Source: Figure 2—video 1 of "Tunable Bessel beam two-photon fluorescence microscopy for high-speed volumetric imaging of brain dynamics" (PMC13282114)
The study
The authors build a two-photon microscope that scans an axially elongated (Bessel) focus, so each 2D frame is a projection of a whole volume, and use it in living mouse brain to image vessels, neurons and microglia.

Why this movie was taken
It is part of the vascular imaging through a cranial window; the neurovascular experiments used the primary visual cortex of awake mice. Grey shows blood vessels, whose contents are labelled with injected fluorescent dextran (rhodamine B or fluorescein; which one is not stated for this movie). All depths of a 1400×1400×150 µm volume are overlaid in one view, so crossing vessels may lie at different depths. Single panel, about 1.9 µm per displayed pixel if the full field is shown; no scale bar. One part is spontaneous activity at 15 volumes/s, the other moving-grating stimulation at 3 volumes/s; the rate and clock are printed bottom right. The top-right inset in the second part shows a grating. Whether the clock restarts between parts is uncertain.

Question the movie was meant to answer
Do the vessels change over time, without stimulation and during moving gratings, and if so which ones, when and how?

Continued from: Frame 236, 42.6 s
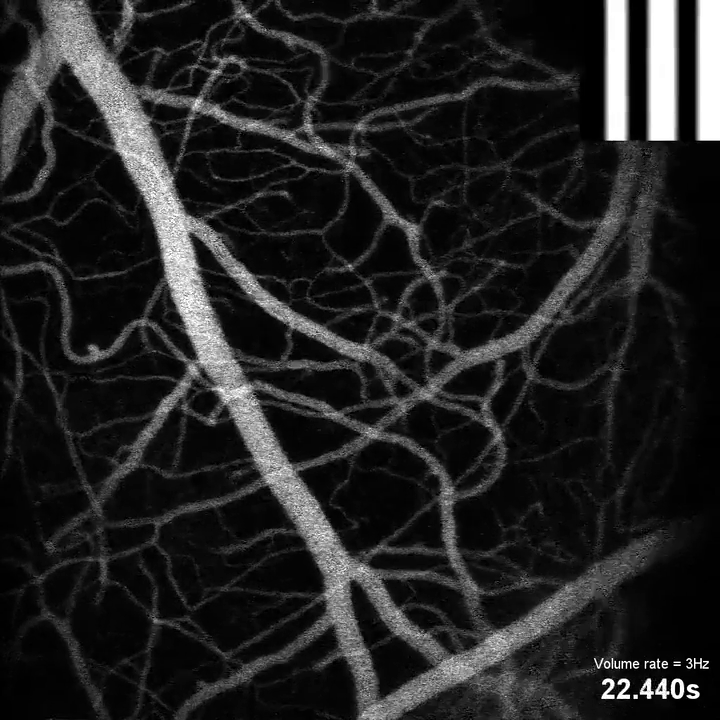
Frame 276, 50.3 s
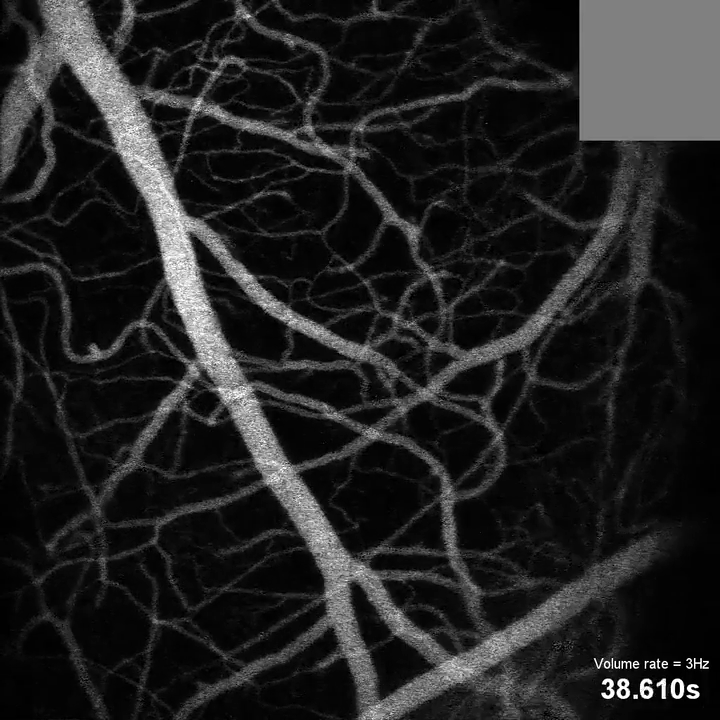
The arterial tree keeps responding to the gratings across these 16 s of clock time. After the vertical grating the S-bend arteriole lies near 16.7 µm. It begins to widen late in the grey screen, before the oblique grating arrives at 26.5 s, and reaches 18.8 µm by about 28 s, then narrows to 16.4 µm by 33 s. The horizontal grating at 34.3 s brings it to 18.5 µm at 36.3 s, followed by a return to 16 µm in the grey that follows. The forked arteriole goes through the same course, from 21.0 to 22.3, 20.8, 22.1 and 20.2 µm.

Because the oblique response builds on a rise that started earlier, part of it is probably spontaneous; the horizontal one begins from a steady narrow baseline and is the cleaner case, with about 9% dilation within 2 s.

The trunk stays at 55 µm and the curved vessel at 32–33 µm throughout, so the veins show no delayed swelling. Each dilation is fully reversed, so repeated gratings do not add up to a lasting relaxation.

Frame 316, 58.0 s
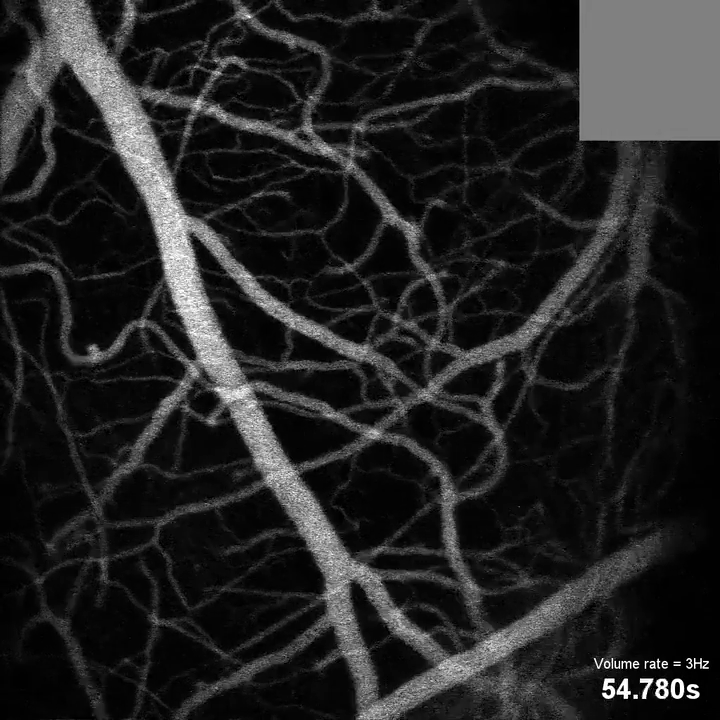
The arterioles dilate to the oblique grating and again to the vertical one in these 16 s of clock time, but recover less completely than before. From 41.6 s the S-bend arteriole widens from about 16 to 18.6 µm, peaking at 43.6 s with a gain of about 10%. In the grey screen it stays near 18 µm until about 48 s instead of returning to baseline. The vertical grating at 49.3 s then brings it to 19.2 µm and the forked arteriole from 21.0 to 22.3 µm, peaking at about 52 s, later than after earlier gratings. A partial narrowing is followed by a small second widening near 55 s with no grating on.

The incomplete recovery suggests spontaneous dilation, perhaps from arousal, added to the visual response; this is a guess, as behaviour is not shown. The vertical grating clearly dilates the arterioles this time, so its earlier weak effect was not a fixed property of that orientation.

The trunk stays at 55 µm. One volume at about 53.1 s is dimmer and softer over the whole field, so even the curved vein looks wider; tissue movement or a depth shift explains that better than venous dilation.

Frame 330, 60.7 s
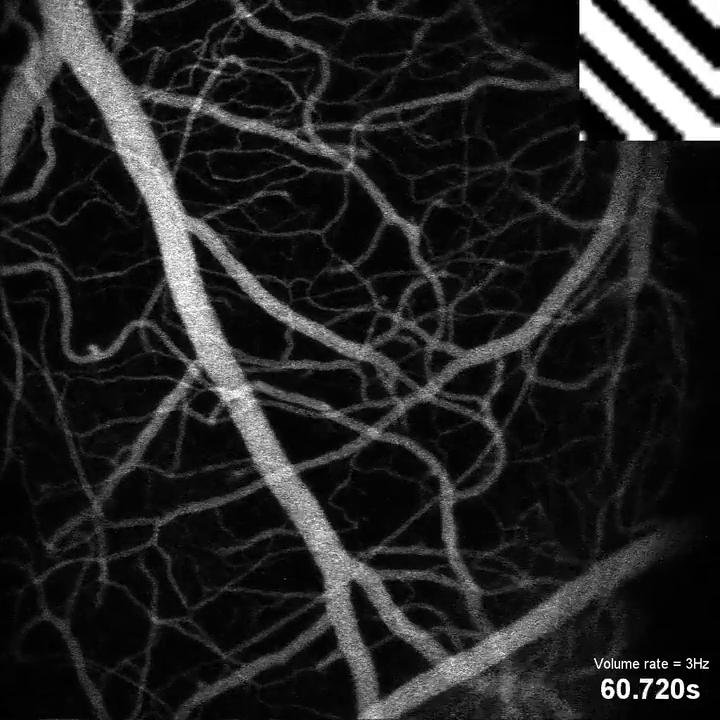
The arterioles constrict during the grey screen and respond only weakly to the last oblique grating. The S-bend arteriole narrows from about 18 to 17 µm by 57 s, so the extra dilation seen at the start of this interval fades. After the grating appears at 57.1 s, it widens to only about 17.7 µm by 59 s, and the forked arteriole from about 20.7 to 21.2 µm. By 60.7 s, with the grating on for 3.6 s, both are near or below their width at onset.

The rise peaks about 2 s after onset, like the stronger responses, but at roughly 2% it is no larger than spontaneous changes. Coming just after a strong dilation, the muscle or the neurons may be partly refractory; a weaker drive or a passing change in alertness would look the same.

The trunk stays at 55 µm and the curved vessel near 32–33 µm, and the cortex makes no jolt. The weak response is therefore a property of the arterial tree or its drive, not of image quality.

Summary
Arterioles set cortical blood supply: smooth muscle in their walls adjusts lumen width, and veins drain the tissue. Here dextran marks both. The movie separates them by behaviour: two winding vessels, one crossing the broad trunk after an S-bend and one forked, dilate and constrict together with a loop that seems to link them, while the trunk (55–58 µm) and a long curved vessel (about 32 µm) hold nearly constant width and are probably veins.

At rest (about 60 s on the clock), the arterioles dilate strongly three times, peaking near 8, 20.5 and 55 s on the clock (movie 3.8, 10.0 and 26.7 s), with smaller changes between and constriction below baseline after the first two. The S-bend arteriole ranges from 16 to 20.5 µm and the forked one from 20 to 25.7 µm. The brain shifts by up to 17 µm around the second dilation and up to 10 µm around the third.

After the title card (29.1 s), eight gratings alternate with grey, each lasting about 4 s. The arterioles start narrow and dilate with the gratings, then narrow again.

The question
Yes, vessels change, and they are the arterioles. Without stimulation they swing by about 25% of their diameter from trough to peak, irregularly. During gratings they widen on average by about 8%, beginning about 1 s after onset, peaking at about 2 s and returning to baseline by about 4 s. Clear examples follow the gratings starting at clock 3.7, 11.4, 34.3 and 41.6 s (movie peaks 34.5, 38.4, 49.1 and 52.5 s). Gains range from about 10% to 2%, smallest at the first vertical and the last oblique grating. The veins show no response tied to the gratings within about 1%.

The size and timing resemble sensory-evoked pial dilation in awake mice (PMC7481125). Spontaneous changes are larger than evoked ones, so single responses can be blurred by them; the average over gratings is firmer. Flow and neural activity were not measured here, and vessel identity is inferred from shape and behaviour.

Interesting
Two of the three strong resting dilations coincide with brain movement, so running or arousal may have driven them; in other work locomotion dilates pial arterioles within about a second (PMC7556878). The coincidence is clear, its cause a guess. Recording running and pupil size would test it.

The S-bend and forked arterioles dilate almost in step and appear joined by the loop. Such loops in other work let blood route around a blocked branch (PMC6026131); here the loop could also carry the dilating signal. Confidence in the connection is moderate, because depths are overlaid. A depth-resolved stack would settle it, and faster imaging would show where each dilation starts.

The dilation ends about when each 4 s grating ends, and is already falling before that. Neural adaptation or active constriction could explain this; longer gratings with simultaneous calcium imaging would distinguish them. The weaker responses mostly started from arterioles already partly dilated, so starting tone may limit the response. With two trials per orientation, confidence is low.

